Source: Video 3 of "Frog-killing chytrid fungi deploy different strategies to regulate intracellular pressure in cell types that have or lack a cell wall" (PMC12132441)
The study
The authors ask how the frog-killing chytrid fungus Batrachochytrium dendrobatidis (JEL423) controls its internal pressure in two cell types, the zoospore, which has no cell wall, and the walled sporangium. They use live imaging, changes in external osmolarity and small-molecule inhibitors.

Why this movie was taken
It is part of the basic description of the inside of untreated zoospores. One zoospore is held under an agarose pad in dilute salts (0.1X Bonner's), which flattens the cell so that nearly its whole volume lies in one focal plane. Single panel, brightfield, 100x objective, no stain or fluorescent marker; the lookup table is inverted, so light and dark are swapped. Arrows and arrowheads added by the authors point to example structures. By the methods, images were taken every 250 ms for 3 min; the printed clock (min:s) runs from 00:00 to 03:00. About half of the file's frames appear to be duplicates. Scale bar 5 µm.

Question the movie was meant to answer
What structures can be seen inside a living zoospore, and do their number, size, position or appearance change over time, or stay the same?

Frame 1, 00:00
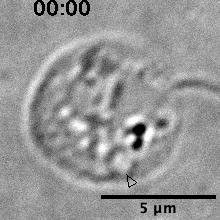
This is a chytrid zoospore, the swimming dispersal stage, which lives on stored reserves and has no cell wall. In dilute salts its cytoplasm is almost certainly more concentrated than the medium, so water should keep entering by osmosis. With no wall to push back, the cell must limit that entry or expel water, or it will swell and burst. Many wall-less freshwater protists use contractile vacuoles, which fill slowly, then empty outside. The movie asks whether any compartment here behaves that way while others stay constant.

At the start the zoospore looks intact: its edge is smooth, its outline is rounded and about 7 µm across under the flattening pad, and its single flagellum extends from one side. Near the flagellar side sits a pair of strongly refractile bodies, probably lipid globules, which chytrid zoospores carry as fuel alongside microbodies and mitochondria. Several smaller compact bodies lie deeper in the cell, and elongated structures elsewhere could be mitochondria or other membranes; without a marker, I can't assign them. The authors' arrowhead marks a weakly contrasted, rounded body just under the membrane, a bit under 1 µm wide. It is a plausible fluid-filled vacuole, but only a change in its size over time would show that it pumps water.

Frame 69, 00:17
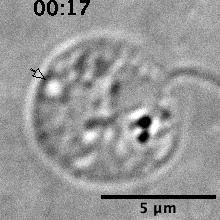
The zoospore is running more than one vacuole, at separate sites and out of phase, which supports active water removal. The arrowheaded body stays under the membrane, shrinks between 3 and 8 s, and is no longer distinguishable by 11 s. Meanwhile, on the far side of the cell, a tubule-like compartment appears within half a second by 3 s, becomes two bodies by 4 s and one elongated body by 5 s. It rounds at 6 s (arrow), stretches again at 7 s, and settles as a round vacuole about 1 µm wide by 8–9 s. It then shrinks in place to roughly 0.7 µm by 17 s. A tubule that breaks and rejoins, then is pulled round by membrane tension, would explain this, though the fusion itself isn't resolved.

The slow, in-place shrinkage looks like fluid leaving through a narrow pore, probably to the outside, though no pore is resolved. Here filling looks faster than emptying, so my "fill slowly" generalisation may not fit. Loss of focus is less likely because the lipid-like pair stays sharp and nearly constant in size. The cell outline also barely changes, as expected if expulsion roughly balances water entry.

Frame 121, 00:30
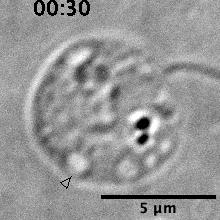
The zoospore finishes one emptying and starts another elsewhere, so this now looks like a repeating contractile-vacuole cycle. The arrowed vacuole keeps shrinking in place, is barely visible at 21 s and is gone by 23 s, about 17 s after it appeared. Across the cell, two small bodies and an elongated compartment seen at 17 s fade by 19 s. A rounded vacuole about 1 µm wide replaces them just under the membrane by 21 s (arrowhead). This strengthens the idea that smaller compartments coalesce, though I still can't see a merger. The new vacuole then stays near 0.9–1 µm to 30 s, so any emptying is slow so far.

Near the lipid-like pair, a cluster of small compartments at 26 s gives way to a rounded vacuole by 28 s, with smaller neighbours. Another elongated compartment appears near the first emptied site by 26 s, possibly the next to load. The lipid-like pair and several denser bodies persist, so the turnover is specific to these probably fluid-filled compartments.

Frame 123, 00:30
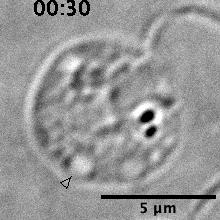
The zoospore turns in place while its flagellum changes shape, and of its water-handling compartments only one clearly changes. Within the same clock second, the flagellum goes from a gentle curve to a sharp bend close to the cell, and another stretch of filament, probably its distal part, comes into view. Dynein-driven bending probably supplies the torque: flagella push cells through water, but the pad confines this one, so the force turns the body instead.

The lipid-like pair, the denser bodies and the vacuoles all shift the same way around the cell, by roughly 8°, while the outline stays put. This fits whole-body rotation better than cytoplasmic streaming or stage drift.

The elongated compartment near the first emptied site becomes much shorter and rounder within this half second, as expected if it is becoming a vacuole, though a slight tilt could contribute. The arrowheaded vacuole and its neighbour near the lipid-like pair both stay about 0.9–1 µm wide, so neither has visibly emptied, as expected given the earlier 17 s emptying. One small body beside them looks fainter, which tilt could explain. From here, vacuole sites are best tracked relative to the lipid-like pair.

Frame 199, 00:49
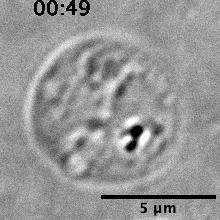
The zoospore empties four vacuoles and begins reloading, strengthening the case for a repeating contractile-vacuole cycle. The arrowheaded vacuole shrinks in place from about 0.9 to 0.7 µm by 37 s and is gone by 40 s, about 19 s after it appeared, close to the first one's 17 s. Its neighbour near the lipid-like pair shrinks too, and both vanish within about a second of a smaller body that loaded under the adjacent membrane only at 35 s. Sites can therefore empty together, not only out of phase as I suggested. The compartment near the first emptied site finishes rounding by 31–32 s, holds its size, then shrinks from about 40 s and is gone by 44 s, favouring rounding up as a step in vacuole formation. It is unaffected when the other three disappear and the lipid-like pair stays sharp, so focus loss is unlikely.

Small compartments then return, including a ring around a denser centre by 46 s, and by 49 s a vacuole roughly 0.8 µm wide lies under the membrane. Between 46 and 49 s the whole cell turns about 25°, probably with a tilt that takes the flagellum out of focus. Allowing for that turn, this vacuole sits between two emptied sites, so reuse of exactly the same site isn't shown.

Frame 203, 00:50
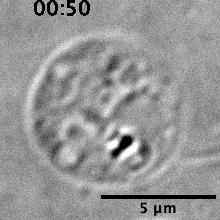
The zoospore keeps turning under the pad, by roughly 20–25° in about a second, so most of what looks rearranged here is the whole cell moving. The lipid-like pair, the denser bodies and the elongated structures all swing the same way around the cell while its outline holds. The flagellum comes back into view on the lipid-like side, which supports my earlier reading that it had only tilted out of focus. Its beating probably drives the turn.

The vacuole under the membrane travels with the cell and stays about 0.8–0.9 µm wide, so it shows no measurable filling or emptying. Its inner neighbour, the ring with a denser centre, changes from an oval to a rounder, slightly broader profile. The ring was already present before this turn, so tilt did not create it, and it could be a compartment still loading. But the lipid-like pair also changes profile, its two bodies now looking more joined, so tilt could explain the ring's new shape. A second, paler vacuole becomes clearer under the far membrane; it was faintly visible before the turn, so it may be loading or tilting into focus.

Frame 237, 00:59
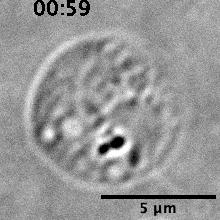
The zoospore empties two vacuoles while a neighbour finishes loading, so pumping passes between sites. The vacuole under the membrane shrinks in place after 54 s and is gone by 57–58 s, probably 8–11 s after it formed. The paler one under the far membrane shrinks from 54 s and is gone by 56 s. The cycle time is therefore not fixed near 17–19 s.

The inner ring around a denser centre keeps changing shape and broadens to about 1.5 µm by 54 s. At 56 s it breaks into small bodies, and within a second one smooth, round vacuole 0.9–1 µm wide replaces them. This favours loading over tilt as the explanation for its earlier rounding. Small compartments probably fuse and membrane tension rounds the product, though no fusion is resolved.

A small compact compartment also appears beside the emptied site at 56 s, while a remnant of the old vacuole is still visible, so it is not simply that vacuole displaced. Another vacuole rounds up near the lipid-like pair by 57 s. The new vacuoles persist to 59 s; the pair stays sharp despite a modest turn of the cell, and the outline holds.

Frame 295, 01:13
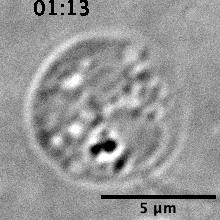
The zoospore keeps several vacuoles cycling on different timetables, so water expulsion is probably shared among sites rather than run by one fixed organelle. The vacuole near the lipid-like pair is gone by 1:04, only about 5–7 s after it formed. The inner vacuole holds near 0.9–1 µm to about 1:06, then shrinks in place to roughly 0.65 µm by 1:13, so it can hold its volume before releasing it.

The small compartment under the membrane shifts about 0.6 µm along the cortex between 1:01 and 1:04, while the lipid-like pair barely moves, then is gone by 1:09. Either it moved or another replaced it. A faint elongated compartment nearby gives way to a small round one by 1:11, probably the next to load.

Deeper in the cell, another vacuole is round at 1:11 but elongated with a small neighbour at 1:13. This may be a second compartment joining, so rounding up isn't strictly one-way. The cell rocks slightly, but its outline holds.

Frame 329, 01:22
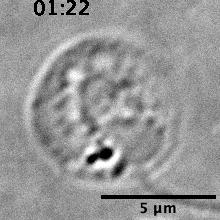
The zoospore finishes one emptying and loads a new vacuole deeper in the cell. The inner vacuole, about 0.65 µm wide at 1:13, is gone by 1:15, about 18 s after it formed, close to the first two. The small compartment under the membrane fades by 1:16 and is gone by 1:18 without growing, so my guess that it was next to load looks wrong; it may have emptied or been absorbed by a neighbour.

The elongated deep vacuole and its small neighbour give way to one round vacuole by 1:15, which supports joining. It holds near 0.8 µm to 1:18, then shrinks slightly by 1:22. From 1:16, a beaded chain of compartments forms between it and the lipid-like pair, and by 1:20 the beads have become a continuous rod whose end reaches the vacuole. This is probably small compartments fusing into a tubule, but no flow into the vacuole is visible. The rod borders a rounded central region, possibly the nucleus or the ribosome cluster that fills about a fifth of the zoospore in another chytrid (PMC8887899). A broader, faint compartment appears toward the opposite side of the cell from the pair by 1:22. The pair stays sharp but shifts about 0.3 µm, so slight tilt may explain some fainter changes.

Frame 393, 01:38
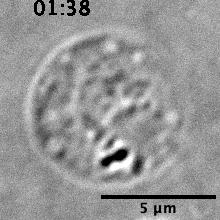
The zoospore keeps overlapping vacuole cycles going: the rod beside the deep vacuole condenses into a new vacuole while the old one empties. The rod still abuts the deep vacuole at 1:23, then shortens by 1:25, leaving two compact bodies side by side. The upper one is the deep vacuole itself, which shrinks in place and is gone by 1:28, about 13 s after it became round. The lower one rounds up by 1:27 to about 0.75 µm. Membrane tension would round a rod this way; fluid could also have passed between the two while they touched, but no flow is resolved. The new vacuole shrinks in place to about 0.5 µm by 1:35 and is gone by 1:37.

The broad compartment away from the lipid-like pair rounds up by 1:25, fades from 1:33 and is gone by 1:35, so it too was transient. Nearer the membrane, an elongated compartment at 1:27 rounds to about 0.8 µm by 1:30, shrinks, and disappears in the same second as the rod's vacuole. A small body also appears under the flagellar-side membrane by 1:30 and persists.

The cell turns roughly 20° only after 1:37, so those two losses precede the turn. The lipid-like pair persists and the outline holds.

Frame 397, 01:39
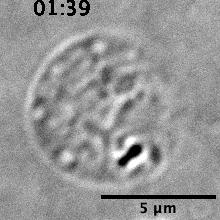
The zoospore keeps turning beneath the pad, by roughly 15-20° in about a second and in more than one step, so most of the apparent rearrangement is the whole cell moving. The lipid-like pair, the elongated structures next to it and several small bodies swing the same way. The flagellum probably drives this, though it isn't resolved here.

The cell probably tilts too: on the side away from the pair, some bodies don't follow a simple rotation, and a small round one now appears just under the membrane. A ring-like compartment about 1 µm wide also appears beside the pair, where only a vague grey patch was visible mid-turn. It could be a vacuole assembling, as seen earlier, or one brought into focus.

Across the cell, a small body under the membrane fades while the nearby cell edge also becomes indistinct, so I wouldn't count that as emptying. Nothing here clearly fills or empties; whether the ring rounds up and then shrinks will be the test.

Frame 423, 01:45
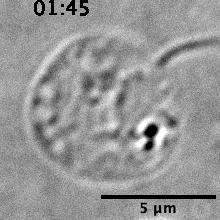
The zoospore loads new vacuoles on the side away from the lipid-like pair, while the ring I was watching fails its test. The ring beside the pair opens into an arc by 1:40 and is gone by 1:42 without rounding up, so it may have emptied, fed another compartment or tilted out of focus; my suggestion that it was a vacuole assembling is unsupported.

A small, faint body under the far membrane becomes a distinct round vacuole by 1:41 and persists. Beside it, two small bodies at 1:43 give way to one round vacuole, roughly 0.65 µm wide, by 1:44, which probably reflects fusion. Another vacuole farther along that cortex shrinks from about 1:41 and is barely visible by 1:44, so probably emptied; a small body nearby at 1:45 could be its remnant or a different compartment.

The cell turns about 10° by 1:40, then a similar amount after 1:44, when the flagellum swings sharply into focus. Its beating probably still drives these turns. The outline holds, so the cell isn't visibly swelling.

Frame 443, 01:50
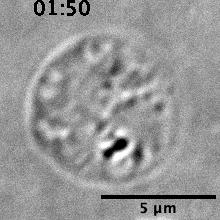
The zoospore swings through a large turn while holding vacuoles loaded earlier, and new compartments take shape beside them. It first rocks about 10° with its flagellum in view, then from 1:47 reverses and carries the lipid-like pair roughly 50° back, as the flagellum leaves focus. The reversal probably reflects changing flagellar force. A smooth, rounded region beside the pair turns with it, so this structure persists while vacuoles turn over. It is not the region that the rod bordered earlier; one of the two may be the nucleus and the other the ribosome cluster chytrid zoospores carry (PMC8887899).

The two vacuoles under the far membrane survive, at least 9 s and 6 s after becoming distinct. They look fainter by 1:50, but that isn't convincing emptying: they turn less than the pair and lie closer to it, so the cell probably tilted. Farther along that cortex, two rounded bodies at 1:49 become one curved compartment by 1:50. They may be joining; rounding up would support that. A pale compartment about 1 µm wide also appears beside the pair, either loading or tilting into view. The outline shows no swelling.

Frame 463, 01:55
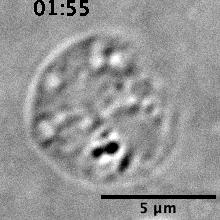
The zoospore reshapes a compartment under the membrane nearer the lipid-like pair before it becomes a vacuole. The curved compartment there does not round up directly: it divides into two round bodies by 1:51, they lie against each other by 1:53, and one round vacuole about 0.8 µm wide replaces them by 1:54. Fusion followed by rounding under membrane tension is the likeliest cause, but the two bodies may never have separated fully, since they came from one curved profile. This vacuole is fainter and slightly smaller at 1:55, too brief a change to call emptying.

Farther along the same cortex, one of two adjacent vacuoles shrinks from about 1:52 and is gone by 1:55. It may have emptied outward or into its neighbour, which persists without clear growth. Across the cell from the pair, another curved compartment passes through a ring-like stage, then gives way to two round bodies by 1:55, so a curved shape need not round up into one vacuole.

The pale compartment beside the pair fades after 1:53, but the cell turns roughly 10–15° then, so tilt could explain this. The outline holds.

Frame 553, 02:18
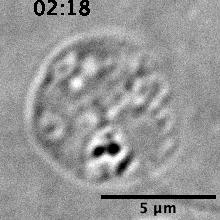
The zoospore runs a full round of filling and emptying while barely turning, the cleanest evidence yet that vacuole turnover isn't a by-product of rotation. It also shows one vacuole draining into another. The vacuole I saw join at 1:54 and its neighbour along the cortex are gone by 1:59.

Away from the lipid-like pair, one of the two round bodies from 1:55 shrinks away by about 2:10, while the other holds until 2:08. Deeper in, a beaded chain at 2:02 becomes a rod, then one compact vacuole by 2:07, which persists; an earlier rod did the same in nearly the same place about 40 s before. From 2:09 a small body grows between the compact vacuole and the holding one while the latter shrinks. A narrow bridge joins those two by 2:12, and one vacuole about 1 µm wide remains by 2:13. Shrinkage therefore need not mean release outside. The gain looks larger than the loss, so it probably fills from elsewhere too.

A vacuole beside the pair appears by 2:01 and reaches roughly 1.1 µm by 2:07, later looking smaller and rounder; another nearer the membrane shrinks by 2:14 and is gone by 2:17. On the pair's other side, an elongated compartment rounds up by 2:10 and disappears by 2:18, when a ring replaces small bodies near the membrane. The outline holds.

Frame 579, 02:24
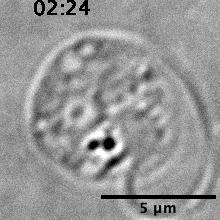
The zoospore empties vacuoles while assembling new compartments beside them, still with little turning. The compact body that formed deep in the cell by 2:07 shrinks by 2:20 and is gone by 2:21, about 14 s later. Its larger neighbour shows no clear growth, so absorption isn't supported; that neighbour fades at 2:23 and is gone by 2:24. Nearer the membrane, a small body and ring become elongated at 2:19, then a round vacuole about 0.8 µm wide by 2:20, which persists beside a smaller one. This probably reflects coalescence and rounding.

The vacuole beside the lipid-like pair gives way to small bodies by 2:20. At nearly the same site, a ring about 1.2 µm wide emerges from 2:22, hinting at site reuse, although rounding up is still needed to confirm loading. The other ring, on the pair's side of the cell, breaks into arcs and small bodies, so rings don't reliably become vacuoles.

The flagellum curls around the cell by 2:23, yet the pair moves only about 0.3 µm. The outline holds.

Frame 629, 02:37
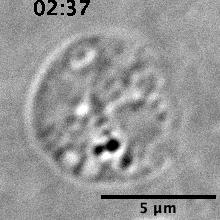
The zoospore turns the ring beside the lipid-like pair into a compact vacuole, so this ring passes the rounding test, although earlier ones did not. It gives way to two elongated bodies by 2:26 and one pinched, elongated compartment by 2:29. That compartment briefly meets a vacuole loading against the pair at 2:30, separates by 2:31, and is a round body about 0.6–0.7 µm wide by 2:33, which persists. Fusion and rounding under tension probably explain this. The product is narrower than the ring, so some fluid may have left or passed to the vacuole it touched.

Under the far membrane, the vacuole formed at 2:20 becomes smaller and fainter from 2:29 and is gone by 2:33, about 13 s after forming. A ring about 1 µm wide appears there by 2:34 and flattens into a curved compartment by 2:37, probably a reload near the same site. Between the pair and the nearest membrane, two vacuoles about 0.8 µm wide load by 2:31.

The outer one looks smaller by 2:35, but the flagellum swings outward then and the cell turns about 10°, so tilt may contribute. The outline holds.

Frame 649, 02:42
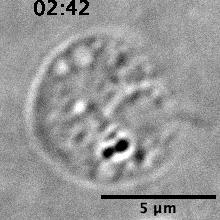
The zoospore empties one vacuole beside the lipid-like pair while two neighbours under the far membrane change size in opposite directions. The curved compartment there didn't round up into one vacuole, as I expected of a reload. It gives way to two bodies by 2:38. The first rounds to about 0.7 µm by 2:39, then shrinks to roughly 0.6 µm. The second broadens from 2:40 and is about 0.8 µm wide by 2:42. Fluid could pass between them, or one could empty outward while the other loads separately; no connection is resolved.

Of the two vacuoles loaded by 2:31, the one farther from the pair shrinks from 2:39 and is gone by 2:41, about 10 s after forming. Its partner persists, as does the compact vacuole from the ring, with no clear shrinkage. A ring emerges near the emptied site by 2:42, possibly the next assembly.

The cell turns only about 10°, too little to explain these opposite changes, and the outline holds.

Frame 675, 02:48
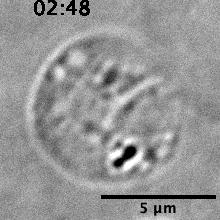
The zoospore empties two vacuoles near the lipid-like pair while two under the far membrane hold. The compact vacuole that came from a ring loses its round profile between 2:43 and 2:44, leaving a faint body beside an elongated compartment, and is gone by 2:45, about 12 s after rounding up. This ends faster than the gradual shrinkage seen earlier, suggesting a quicker discharge or transfer to a neighbour, though tilt may contribute. Between the pair and the nearest membrane, the remaining vacuole shrinks from 2:44 and is gone by 2:46, about 15 s after loading.

The larger far-membrane vacuole stays near 0.75–0.8 µm. Its smaller neighbour dims at 2:44 but returns by 2:45, so that isn't convincing emptying. The ring I suggested was assembling fades by 2:43 without rounding up. Small bodies appear under the membrane on the flagellar side of the pair from 2:46, possibly early loading.

The long, curved structure beside the pair persists, unlike the vacuoles. The cell turns roughly 5–10°, and its outline holds.

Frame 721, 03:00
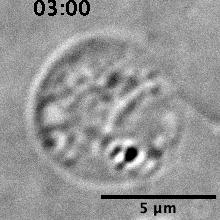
The zoospore ends the movie still loading vacuoles, so turnover continues through all 3 min without visible swelling. The two far-membrane vacuoles touch at 2:49 and look like one two-lobed body by 2:50. An almost unbroken series of elongated and compact bodies then runs about 2 µm along that side of the cell to 2:53, where they branch, shrink and fade. At that place a pale, round vacuole about 0.9 µm wide forms by 2:55 and persists to 3:00. The long curved structure barely turns, so whole-cell rotation can't explain this. The simplest reading is that the vacuoles joined and their membrane moved, with fluid lost or passed on before the new vacuole loaded; neither release nor fusion is resolved. Rings appear on either side of it after 2:56, possibly the next to assemble.

On the flagellar side of the lipid-like pair, one small rounded compartment is distinct by 2:54 and persists, which modestly supports the loading I suggested there. From 2:54 the pair itself changes from two joined bodies to one strong body with fainter neighbours. Because the curved structure holds, the globules probably reoriented locally, though slight tilt remains possible. The pair is therefore persistent, but not constant in profile.

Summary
The zoospore has no cell wall, so water should keep entering from the dilute medium. It appears to counter this with several short-lived vacuoles that load and disappear at different sites, behaving like contractile vacuoles. A rounded vacuole appears within seconds, often where small, rod-like or elongated compartments were, as at 0:06–0:09, 0:21, 1:27 and 2:07. It reaches about 0.7–1.1 µm, sometimes holds its size, then usually shrinks in place. Many vacuoles that could be followed lasted about 10–19 s: one from 0:06 to 0:23, another from 0:57 to 1:15, another from 2:20 to 2:33; a few lasted only 5–9 s. Sites overlap in time without a fixed order, though several can vanish within about a second (0:39, 1:36), and loading continues to 3:00. At 2:09–2:13 one vacuole drains into a growing neighbour, so not all shrinkage is release. Meanwhile the cell turns repeatedly, probably driven by its flagellum, by up to about 50° near 1:47–1:50. Vacuoles also cycle during the nearly still stretch from 1:55 to 2:24. The outline stays about 7 µm across, consistent with expulsion balancing water entry, though neither flux, cell height nor a release pore was measured.

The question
The movie answers the question partly. It clearly shows two classes of structure. Vacuoles change in number, size, shape and position: the arrowed one appears by 0:06 and is gone by 0:23, and the stretches 0:50–0:59 and 1:59–2:18 show further cycles. The strongly refractile pair, probably lipid globules, persists throughout, although its profile changes with turning and near 2:55. Some denser bodies and elongated structures last longer than vacuoles, but tilt prevents tracking each one. Identities here are inferred from shape and behaviour. In the study's companion movies, a membrane dye outlines similar bodies, and the interior of the cell given 50 nM Bafilomycin A1 (a V-ATPase inhibitor) changes far less over time than its untreated partner, which fits proton-driven filling. Fluid content and outward release are not resolved, so water pumping is well supported but not proven.

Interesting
1. Vacuoles often appear within 1–3 s but take several seconds or longer to shrink. This could mean rapid fusion of preloaded compartments, then drainage through a narrow pore, or into a neighbour as at 2:12. I'm fairly confident of the timing in the clearest cases, less so of the mechanism. Faster imaging with a membrane dye, plus a medium dye to detect pore opening, would test it.

2. Vacuoles form at several shifting sites, but a chain becomes a rod and then a vacuole in nearly the same place twice (1:16–1:27 and 2:02–2:07). The zoospore may assemble vacuoles anew at favoured places rather than keep one fixed organelle. Confidence is moderate, because the cell turns. Tracking a tagged V-ATPase or vacuole-membrane protein in three dimensions would show whether membrane persists between cycles.

3. Rings and arcs sometimes become vacuoles (0:57, 2:33) but sometimes break up or fade (1:42, 2:24). They may be tubules that collect fluid, partly emptied membrane, or out-of-focus vacuoles. Confidence is low. Fast volumetric membrane imaging, with electron microscopy of timed cells, could distinguish these.

